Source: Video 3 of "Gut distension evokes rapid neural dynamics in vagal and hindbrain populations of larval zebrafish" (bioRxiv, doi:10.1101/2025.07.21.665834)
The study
The authors pass a fine bent needle through the mouth into the gut of awake, agarose-embedded larvae (microgavage), inject nanolitre volumes, and record vagal or hindbrain neurons by two-photon calcium imaging.

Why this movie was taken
It is an example recording of the left vagal ganglion of an 8 dpf Tg(elavl3:H2B-GCaMP8m) larva, with a nuclear calcium indicator in neurons (brighter when calcium rises). The movie opens with a setup schematic (needle, two-photon objective, prism, infrared light and camera). The later layout has the calcium image (greyscale) at left, with five circled, numbered neurons, and their traces at right. Colours mark the authors' response class, printed below the traces. Red vertical lines mark five injections of E3 medium ("water", no added nutrient). Methods: 2 nL pulses 2 min apart after a 5 min baseline; about 1.3 Hz. Playback speed and scale bar are not given.

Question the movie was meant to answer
Does calcium in vagal ganglion neurons change when fluid is injected into the gut, and how does this compare between neurons and between pulses?

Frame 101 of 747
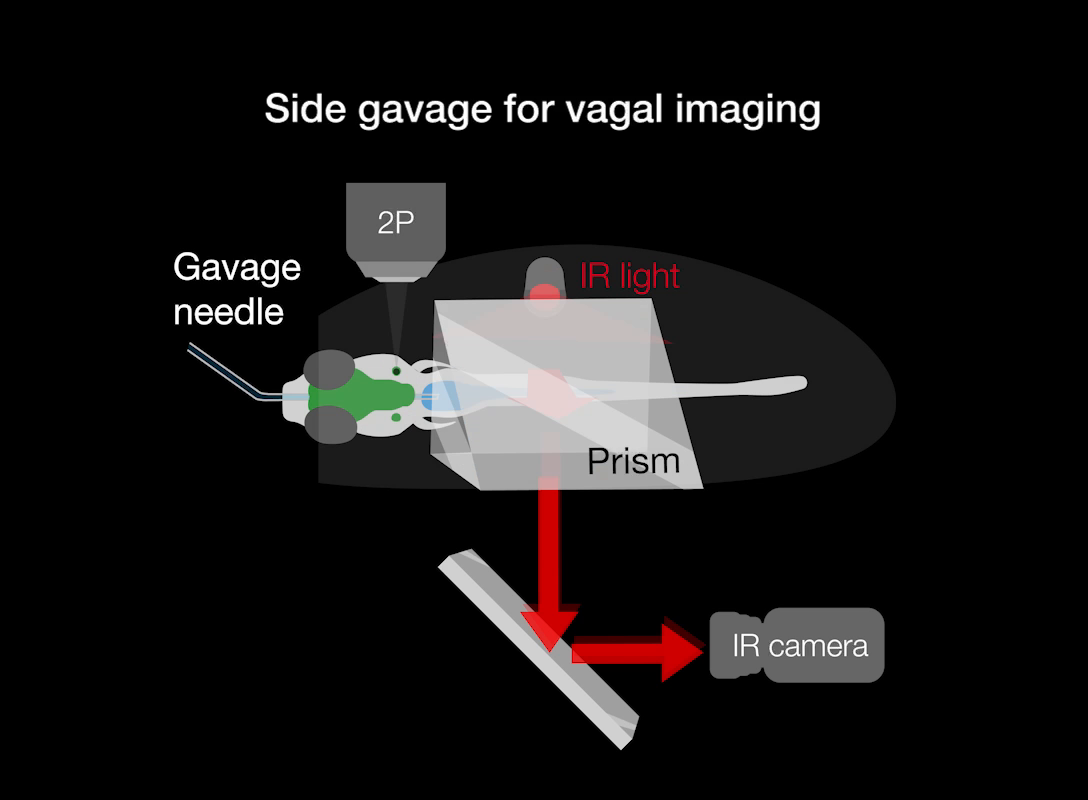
The vagal sensory ganglia are the gut's line to the brain. Each of the paired clusters, drawn behind the head on either side of the hindbrain, holds the cell bodies of sensory neurons. From other work, one branch of each neuron runs to viscera such as the gut and the other enters the hindbrain. Their endings can respond to stretch of the gut wall, and to nutrients or osmolarity, partly through signals from enteroendocrine cells.

The schematic places the needle through the mouth with its tip in the anterior gut, while the two-photon beam reads one ganglion and infrared light, via the prism, lets a camera view the body. Fluid can thus be delivered straight to the gut, largely bypassing taste and swallowing, in an awake larva. E3 adds no nutrient, so a response could reflect distension, its low osmolarity, or contact and pressure from the injection. Repeating the pulse asks whether each neuron responds reliably, adapts or stays silent. Nuclear H2B-GCaMP8m will report calcium reaching the nucleus, a slowed, indirect readout of firing.

No living cells are shown yet: this is a drawing, so it says nothing about the neurons' resting activity or the gut's actual filling.

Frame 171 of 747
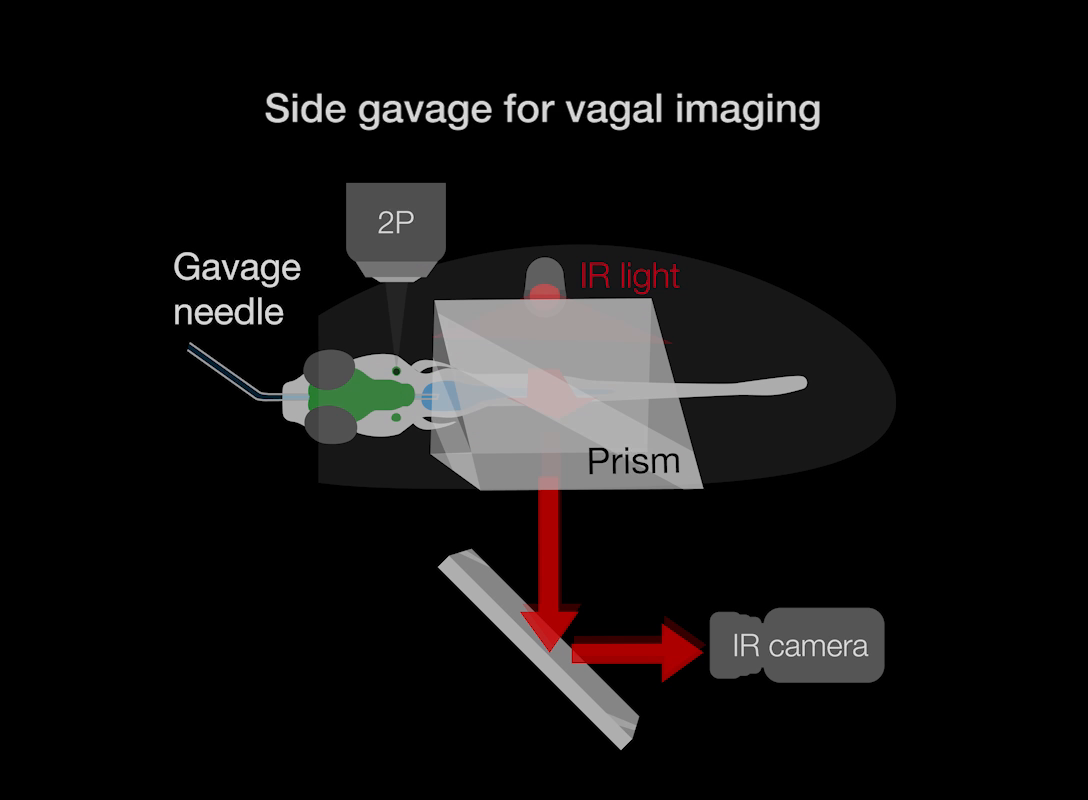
Neither the gut nor the vagal neurons has done anything we can read yet. The larva is still only a drawing, with the needle tip in its anterior gut and the beam on one ganglion. The whole drawing, reporter-expressing brain and ganglia included, dims evenly as it fades out, so this is not a fall in neuronal calcium.

The drawing does limit what the recording can tell us: only one of the two ganglia is sampled, so it cannot show whether its partner responds in the same way. When live neurons appear, their activity before the first E3 pulse will be the reference, because spontaneous firing, or firing driven by the needle already sitting in the gut, could otherwise be mistaken for a response to fluid.

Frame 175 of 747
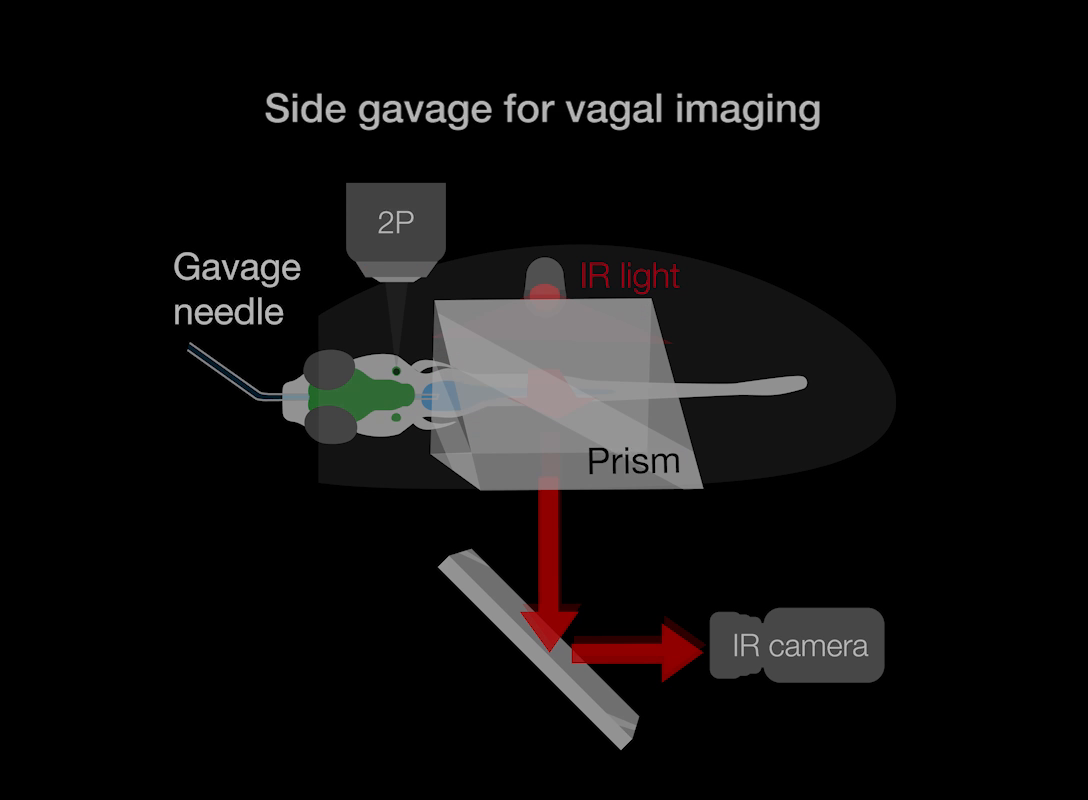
The vagal neurons and the gut still show no activity we can read: the larva remains a drawing, and it only fades further, with the ganglia, gut and instruments dimming together. The gut is drawn the same way throughout, so nothing here represents filling, emptying or a calcium change.

The drawn gut does raise one point for the recording. It is widest at the needle tip and tapers toward the tail, so a pulse would probably stretch the anterior bulb first and might then spread along the lumen. Vagal neurons whose endings lie in different places could therefore meet the same pulse at different times or strengths, one possible reason for them to respond differently. That is a guess that ganglion recordings alone could not settle, because they do not show where each neuron's endings lie.

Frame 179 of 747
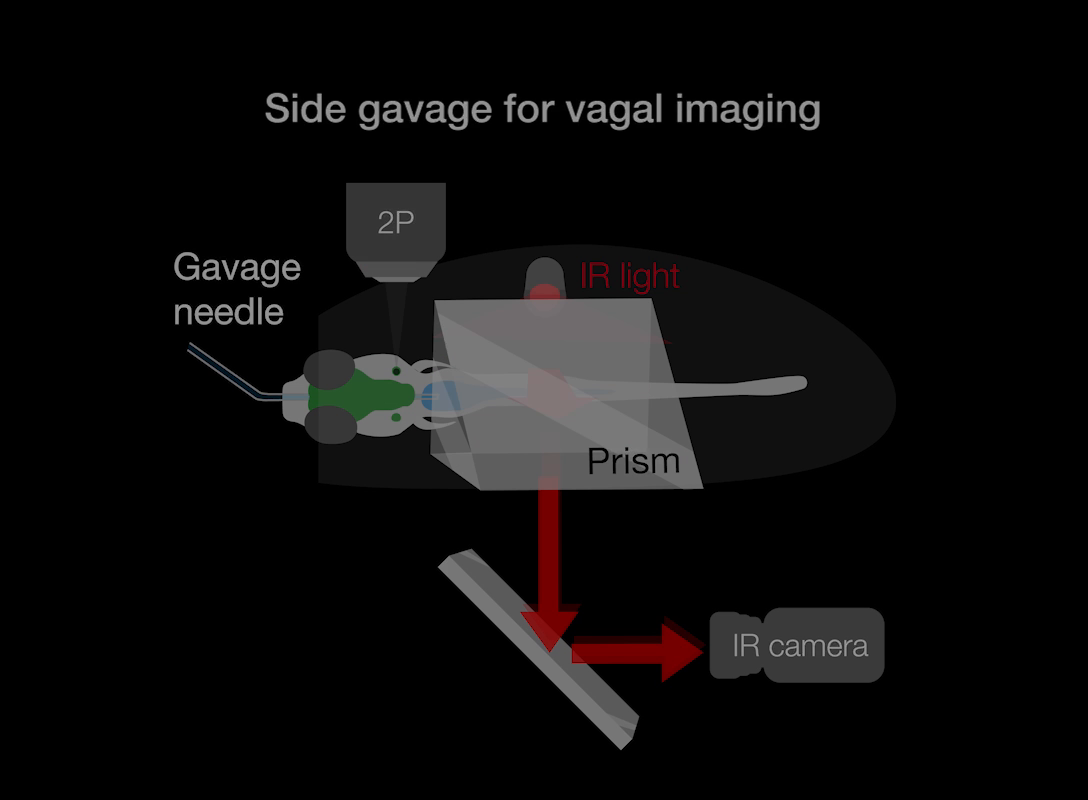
The vagal neurons still give no readable activity: the larva remains a drawing whose ganglia, gut and instruments keep fading together, so neither calcium nor gut filling has changed.

The way the larva lies matters for reading the neurons later. It is drawn with one flank toward the objective and its back toward the prism, which is what lets the beam reach a ganglion on one side; the prism would then probably show the trunk from above or below rather than from the side. A neuron that stays quiet after a pulse could be insensitive to gut fluid, or the fluid might not have stretched the part of the gut it innervates. Watching the gut in infrared could probably help separate these cases, and could also reveal gut contractions or body movements that might excite sensory endings on their own. The later layout is described as pairing only the calcium image with traces, so in this movie gut filling will probably have to be inferred from the injection times.

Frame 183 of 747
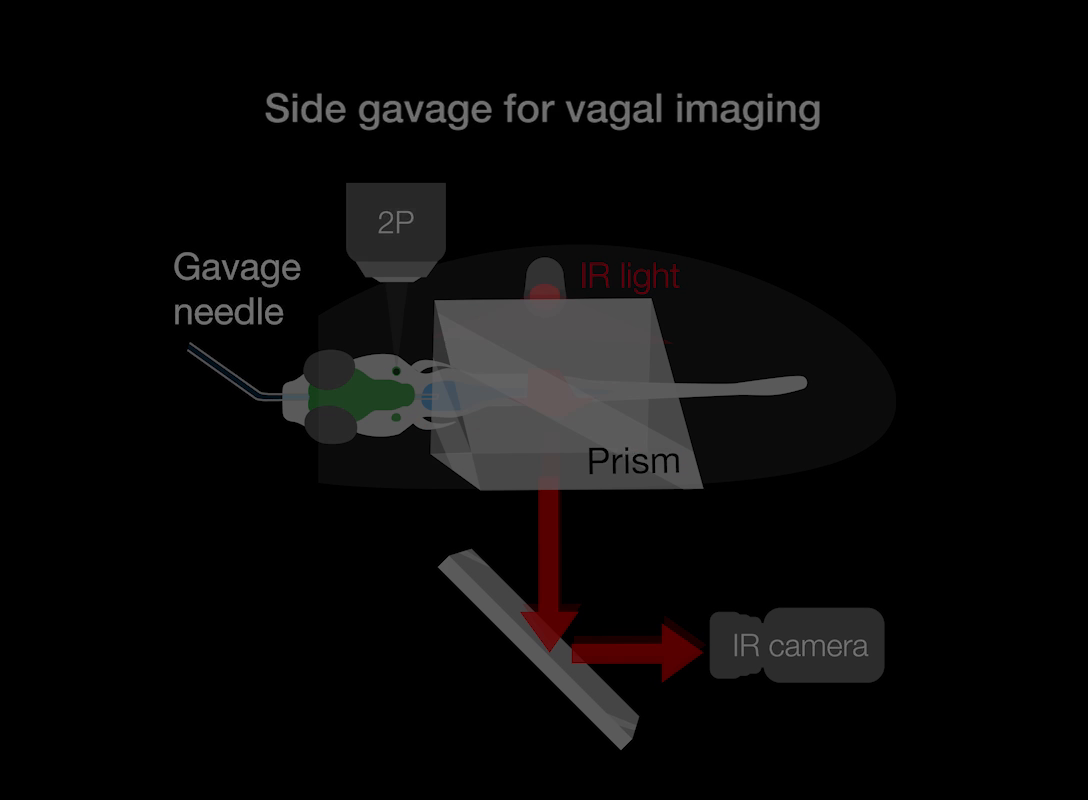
The vagal neurons and the gut still show no readable activity: the larva is the same drawing, and its ganglia, gut and the surrounding instruments only fade further together, so neither calcium nor gut filling has changed.

The one thing worth carrying forward is timing. The E3 pulses are to come 2 min apart, and nuclear GCaMP signals in other zebrafish recordings usually decay over seconds, so a neuron excited only briefly should probably return to baseline before the next pulse. A signal that stayed high between pulses would instead suggest continued firing, perhaps because the gut remains distended, although slow calcium clearance from the nucleus could contribute.

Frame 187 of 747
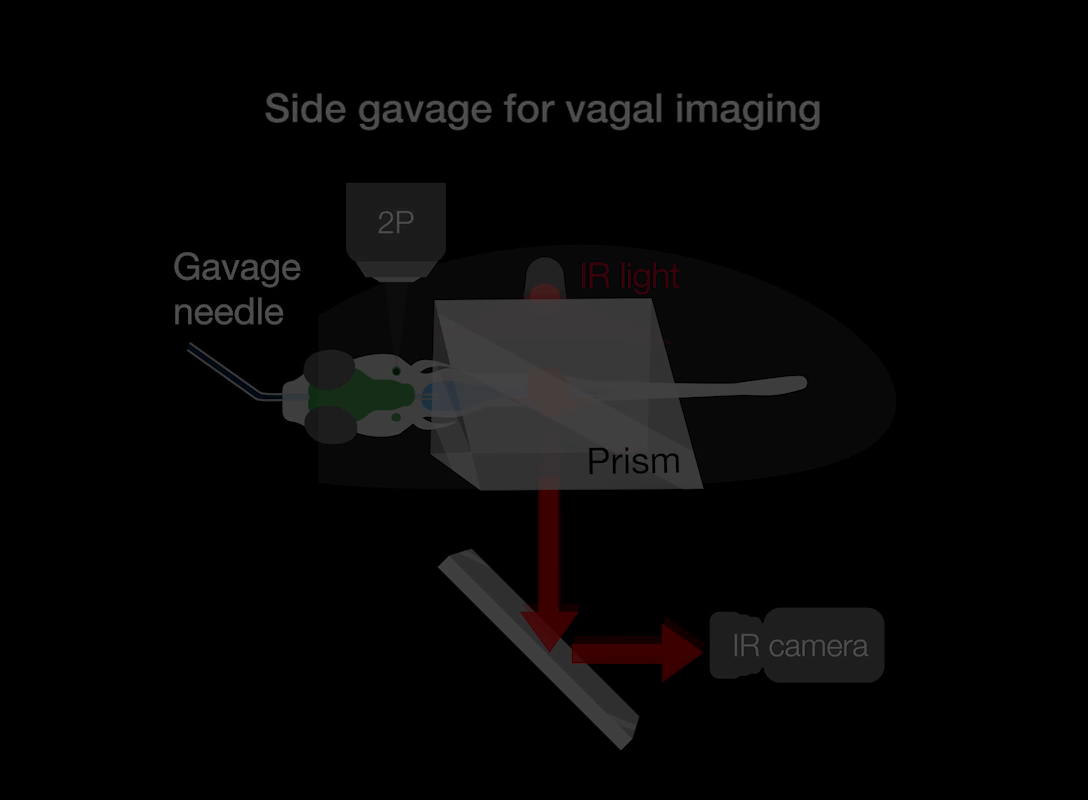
The vagal neurons and the gut still show nothing readable: the larva remains the same drawing, its ganglia and gut fading along with the instruments, so this interval tells us nothing about calcium or gut filling.

The elavl3 promoter marks neurons broadly rather than gut afferents alone. From other work, fish vagal ganglia also contain sensory neurons that serve the pharynx, gills and heart. A neuron that ignores the E3 pulses might therefore not innervate the gut at all. Conversely, because the needle is drawn passing through the mouth, a neuron that responds could in principle be sensing needle movement or backflow in the pharynx.

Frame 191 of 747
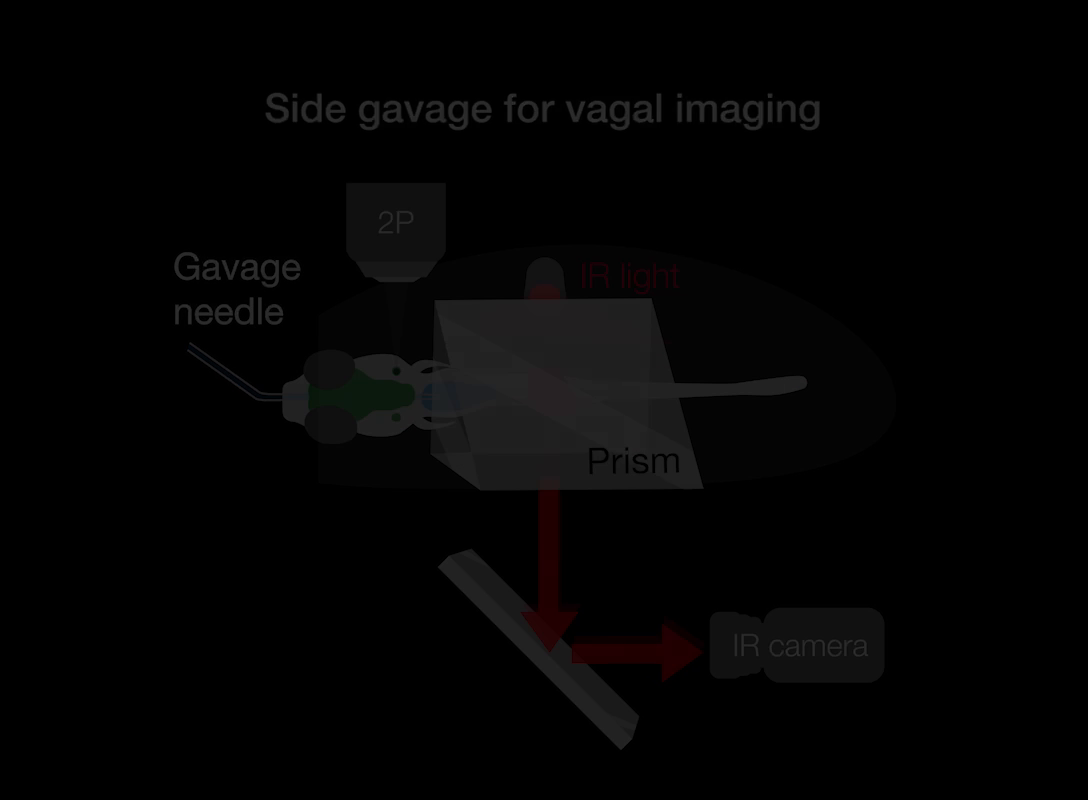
The vagal neurons and the gut still show no readable activity: the larva is the same drawing, now almost faded out, with its ganglia and gut dimming along with the instruments. This interval therefore says nothing about calcium or gut filling.

One point will matter when the pulses are compared. Five 2 nL injections deliver about 10 nL in total, and if the larva does not absorb or expel each dose within 2 min, later pulses will enter a fuller gut. A response that grows from pulse to pulse could then reflect mounting stretch rather than a more sensitive neuron, and one that shrinks could reflect adaptation of the sensory ending or a gut wall that relaxes around the fluid. These are possibilities only, and the calcium traces alone would probably not separate them.

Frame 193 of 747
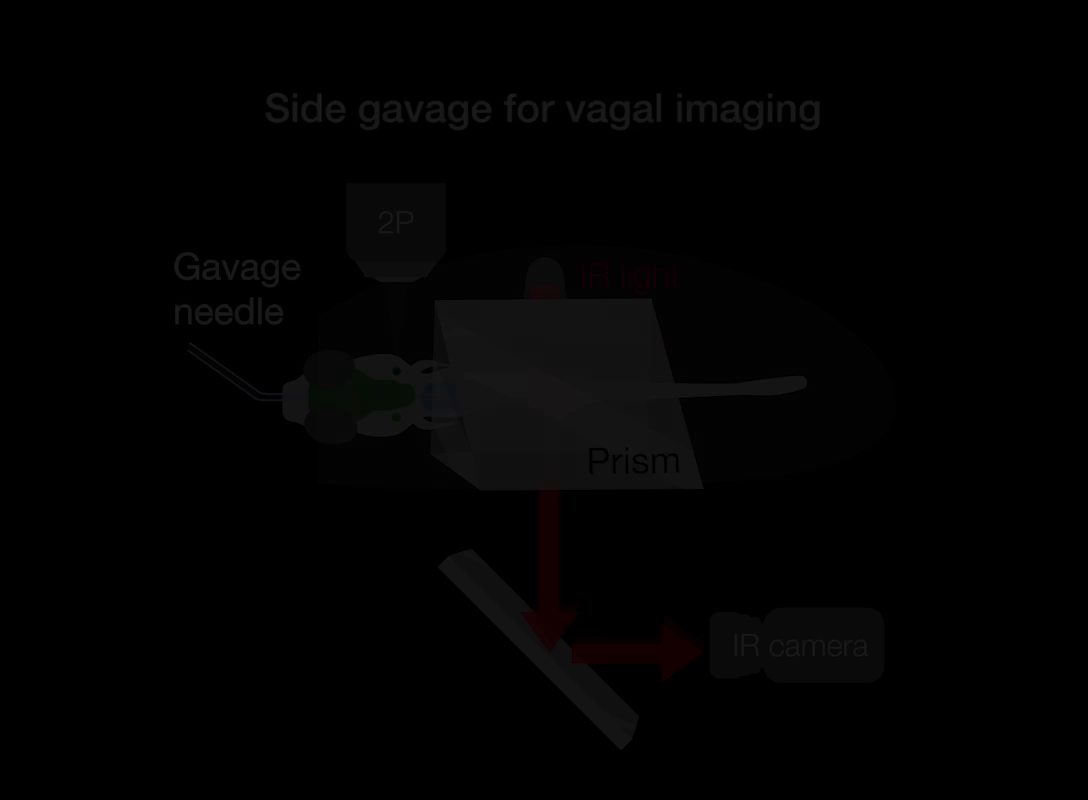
The vagal neurons and the gut have still done nothing readable: the larva is the same drawing at the very end of its fade, with ganglia, gut and instruments dimming together, so this interval carries no information about calcium or gut filling.

The larva being awake will matter once recording starts. Without anaesthetic, its sensory endings and gut motility should be working more normally, but it can also struggle in the agarose. A struggle could squeeze the gut, or shift a nucleus out of the imaging plane and mimic a calcium change. Movement would probably affect many nuclei at once and briefly, whereas a gut-driven response should be confined to particular neurons and outlast the disturbance.

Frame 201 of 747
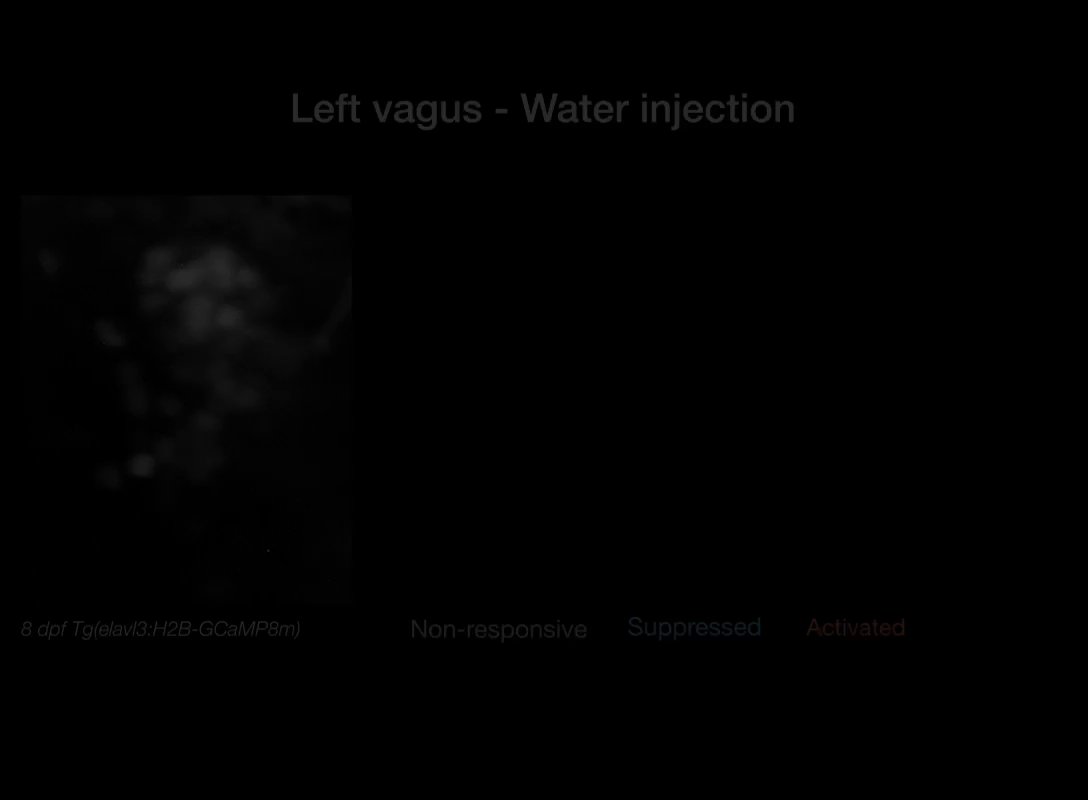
The vagal sensory neurons of the living larva now come into view, but not yet any activity: the whole image and its labels brighten together as the picture fades in, so this is not a rise in calcium. The left ganglion shows a tightly packed group of bright nuclei and a looser trail of mostly dimmer ones. That unevenness could reflect resting calcium, but also H2B-GCaMP8m expression or depth in the focal plane, so each neuron has to be judged against its own baseline.

The printed classes include "suppressed" as well as activated and non-responsive neurons. A calcium fall would be visible only in a neuron with some calcium signal at rest, probably from ongoing firing. E3 might lower that firing by diluting gut contents or relaxing the gut wall, for example, whereas bleaching would cause a slow decline not locked to the pulses. No neuron is circled and no trace has begun, so no cell can be assigned to a class yet.

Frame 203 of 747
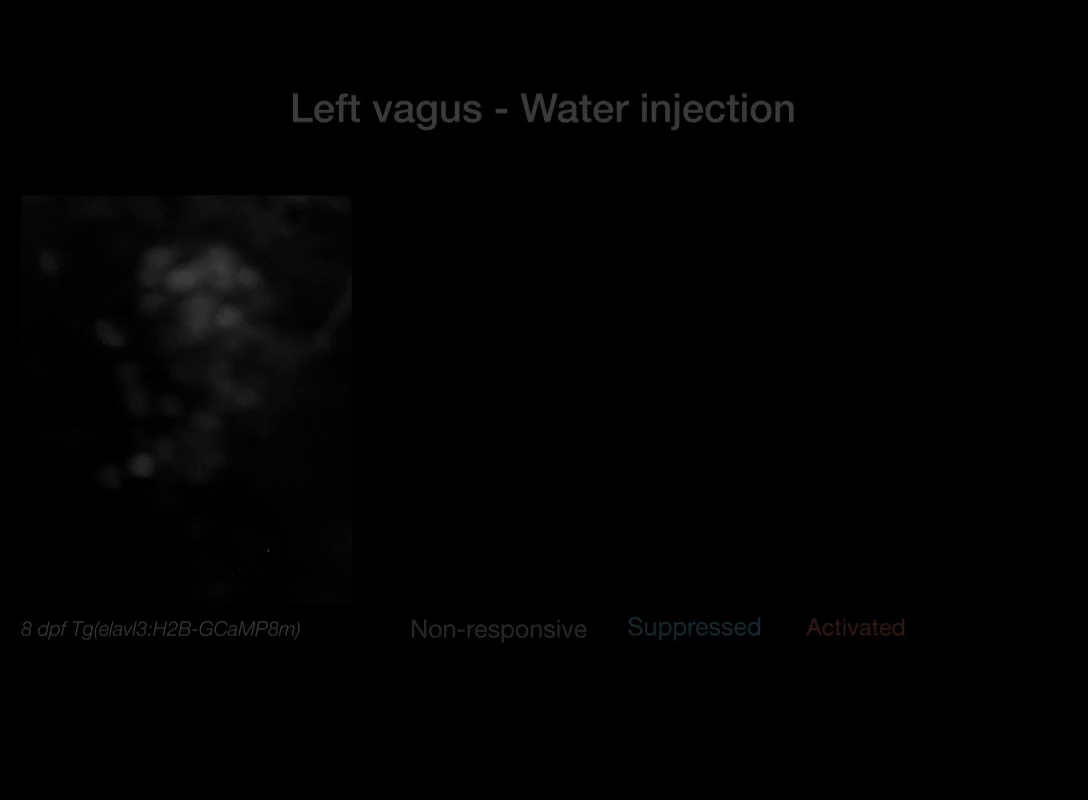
The vagal sensory neurons show no readable calcium change: their nuclei keep the same positions and roughly the same relative brightness while the whole picture, labels included, continues to fade in. The common brightening is therefore not the ganglion becoming active.

The tight packing of these nuclei need not make the neurons act together. In vagal sensory ganglia generally, cell bodies receive few or no synapses, so each neuron's calcium mainly follows impulses arriving from its own peripheral ending. Neighbours could therefore respond differently to the same E3 pulse, and a "suppressed" neuron would more probably have lost drive at its ending in the body than been inhibited by a neighbour within the ganglion. Some nuclei in the dense group blur into one another, however, so light from an active neuron could leak into an adjacent cell's trace and make the two seem more alike than they are.

